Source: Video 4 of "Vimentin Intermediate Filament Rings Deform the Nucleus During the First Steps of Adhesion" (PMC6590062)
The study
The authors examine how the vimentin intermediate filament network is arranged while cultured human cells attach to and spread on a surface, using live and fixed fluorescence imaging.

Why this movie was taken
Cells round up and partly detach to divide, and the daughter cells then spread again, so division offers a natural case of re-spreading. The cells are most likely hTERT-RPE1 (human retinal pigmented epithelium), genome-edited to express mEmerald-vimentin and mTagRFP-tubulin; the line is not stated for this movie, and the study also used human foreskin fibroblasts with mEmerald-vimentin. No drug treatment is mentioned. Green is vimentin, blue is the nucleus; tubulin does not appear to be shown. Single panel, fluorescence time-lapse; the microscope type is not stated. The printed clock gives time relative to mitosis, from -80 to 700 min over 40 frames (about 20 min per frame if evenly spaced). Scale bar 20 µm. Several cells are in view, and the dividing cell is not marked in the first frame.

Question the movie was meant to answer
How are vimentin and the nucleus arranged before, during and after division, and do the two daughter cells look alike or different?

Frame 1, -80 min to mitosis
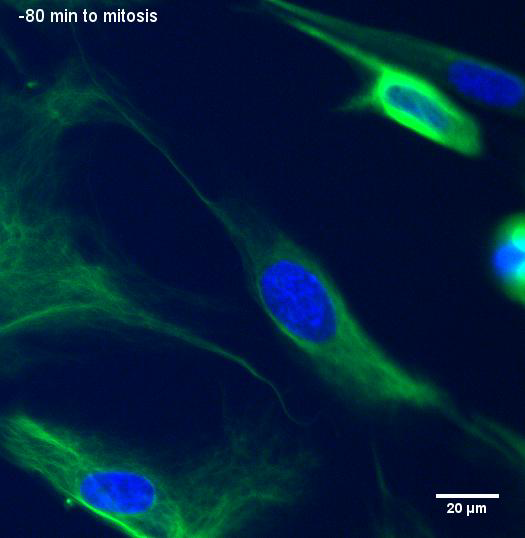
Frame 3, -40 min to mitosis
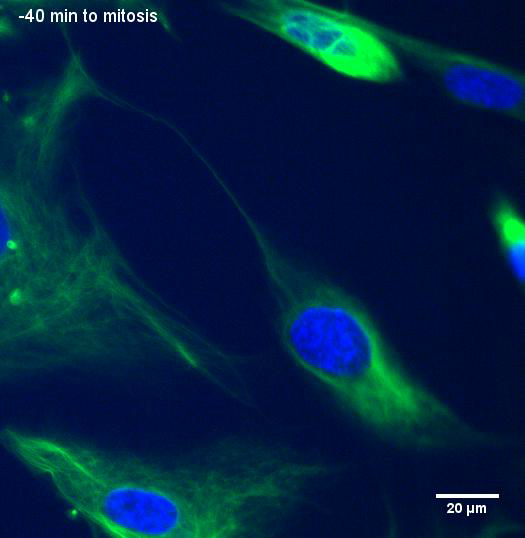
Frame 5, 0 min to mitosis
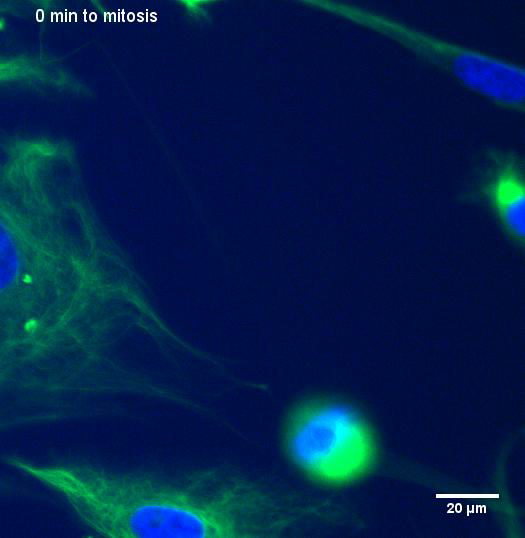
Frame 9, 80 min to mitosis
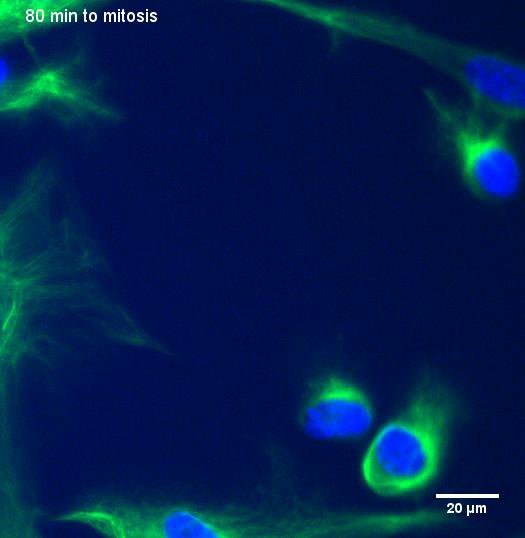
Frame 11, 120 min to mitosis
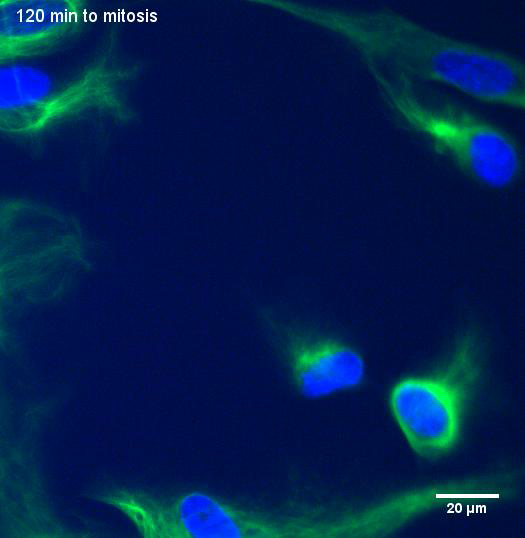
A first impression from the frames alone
Mitotic vimentin cap predicts the vimentin-rich daughter. Seen: before rounding, vimentin gathers in the broad process. At 0 min it is a dense cap on one side of the chromatin, and at 20 min the daughter on that side is far brighter. By 80 min the notes put it at about 2.6 times its sister. Inference: interphase front-rear polarity may survive rounding and bias inheritance of a long-lived filament network, making division asymmetric for cytoskeleton and perhaps for later shape and motility. Thickness, focus and saturation limit the ratio, and this is one division.

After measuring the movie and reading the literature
Lopsided vimentin passes mainly to one daughter
In the one division that could be followed (1 of 1), vimentin lay mostly on one side of the mother's chromosomes and the daughter formed there got at least twice as much as its sister, but that daughter may simply be larger, and unequal vimentin inheritance is already known.

First, what could not be tested. The claim needs many divisions, a cell-volume marker, and an experiment that moves the division axis. This movie offers one complete division, so everything here is 1 of 1. The other three movies show no division in the frames examined, and the second division in view is cut by the frame edge.

The observation holds. In 5 of 5 frames before division, the mother carries most of its vimentin on the lower-right side of its nucleus. Along the later division axis that side has 3.7 falling to 2.6 times the signal of the other. As the process retracts, the network becomes a dense mass beside the chromosomes. Twenty minutes later the daughter on that side has at least 2.1 times its sister's vimentin, and 2.2-2.7 times at 100-140 min in the main measurements. Nuclear stain is near equal and clipping falls mainly in the richer cell. The number shifts with display scaling but stays above one.

The interpretation is only partly supported. Spatial continuity is seen: a lopsided network stays lopsided through rounding and is cut unequally. Cause is not. Two measurements go against a strong reading. Split through the cell's own centre, the mother's asymmetry is only 1.26-1.57. And the richer daughter has the larger footprint: scaled to volume this gives 1.6-1.8 of a 2.3-2.4 ratio at 20 min, and at some later thresholds could cover all of it. Vimentin footprint is not cell outline, so unequal cell size remains open.

The source paper prints this same cell as a case of daughter-cell asymmetry: one daughter rebuilds its network quickly, the other keeps a knot and rings, which the authors suggest may delay rebuilding. In what I read it gives no amounts and does not mention the mother's one-sided network. My measurement adds that the sisters began with different amounts, a possible alternative reason for their different recovery (inference, untested).

Unequal vimentin inheritance is known. The nearest paper I opened, PMC7658978, says vimentin partitions asymmetrically in immortal lines, cytoplasmic vimentin included, and that a pool retracts beside the nucleus before metaphase. Another found it nearly even in a different line. What is left as new is one match between the mother's vimentin-rich side and the richer daughter. My search covered openly licensed titles and abstracts only, and Ogrodnik 2014 could not be opened.

Verdict: a real difference in one division and a new case of a known kind. Next step: unsaturated volumes of many divisions with a cytoplasm marker.

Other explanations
1) B is the larger daughter and vimentin follows cytoplasm volume: about 45% as a major contributor, about 20% as the whole cause. FOR: chromatin about 8-10 px NW of the cell centre at 0 min; SE area of the mother about twice the NW; B's footprint 1.36-1.47 times A at 20 min, and area-to-volume scaling gives 1.6-4.3 overall. AGAINST: at 20 min the scaled volume (1.6-1.8) is below the clipped intensity ratio (2.3-2.4), and mean signal is 1.25-1.93 times higher in B. Footprints come from vimentin and blur, not a cell outline, so this is unresolved.
2) Active retraction into a juxtanuclear cage/JUNQ-like structure passed to one daughter, as published: about 20%, and may operate within the leading account. FOR: dense one-sided mass at -20 to 0 min. No aggregate or centrosome marker and no stated stress, so untested.
3) Focus, thickness or clipping artefact as the whole cause: under 5%. The difference lasts through flattening and clipping falls mainly in B; the exact number stays uncertain.
4) Different synthesis or disassembly after division: under 5% for the initial difference, which is present in the first post-division frame.

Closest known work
Nearest opened: PMC7658978 (passages). It says vimentin is partitioned asymmetrically in dividing immortal cell lines, that cytoplasmically distributed vimentin also does so, and that in most dividing cells a pool retracts beside the nucleus before metaphase. Same: one-sided mass before division, unequal daughters. Left as new here: only that the rich side matched the vimentin-rich process of the mother before rounding, in 1 of 1 divisions.
PMC6744490 (passages): wild-type vimentin nearly even between daughters in SW13/cl.2, uneven with tail-deleted mutants. Differs: unequal here with no mutant stated.
PMC4783030 (passages): GFAP unequal between glioma daughters in live imaging, judged against tubulin. Different filament; it has the control that this movie lacks.
PMC4931277 (passages): progenitor shape biases daughter fate despite rounding, through Delta. Same logic, different molecule and organism.
PMC1750924 (passages; abstract): vimentin-caged aggresomes pass to one daughter. Follows aggregates, not vimentin amount.
Ogrodnik 2014: not opened (id tried from memory was unavailable); its title, in the reference list of PMC4783030, reports asymmetric partitioning of vimentin with JUNQ bodies in mammalian cell lines.

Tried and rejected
Clipping or display artefact as the whole cause: rejected. Unequal illumination: not supported. Ratio of 3.0-3.1 at 60-80 min: contaminated, not used. Unequal cell size: tested through green footprints and NOT rejected. Convergence of sisters at 280-340 min: not accepted, neighbours in the counting zone. Second division at the right edge as replicate: cut by the frame. Bright cell at the top in frames 1-4: leaves the field. Divisions in the other movies: none seen. Nuclear path difference (318 vs 245 px): one pair in a crowded field, not interpreted.

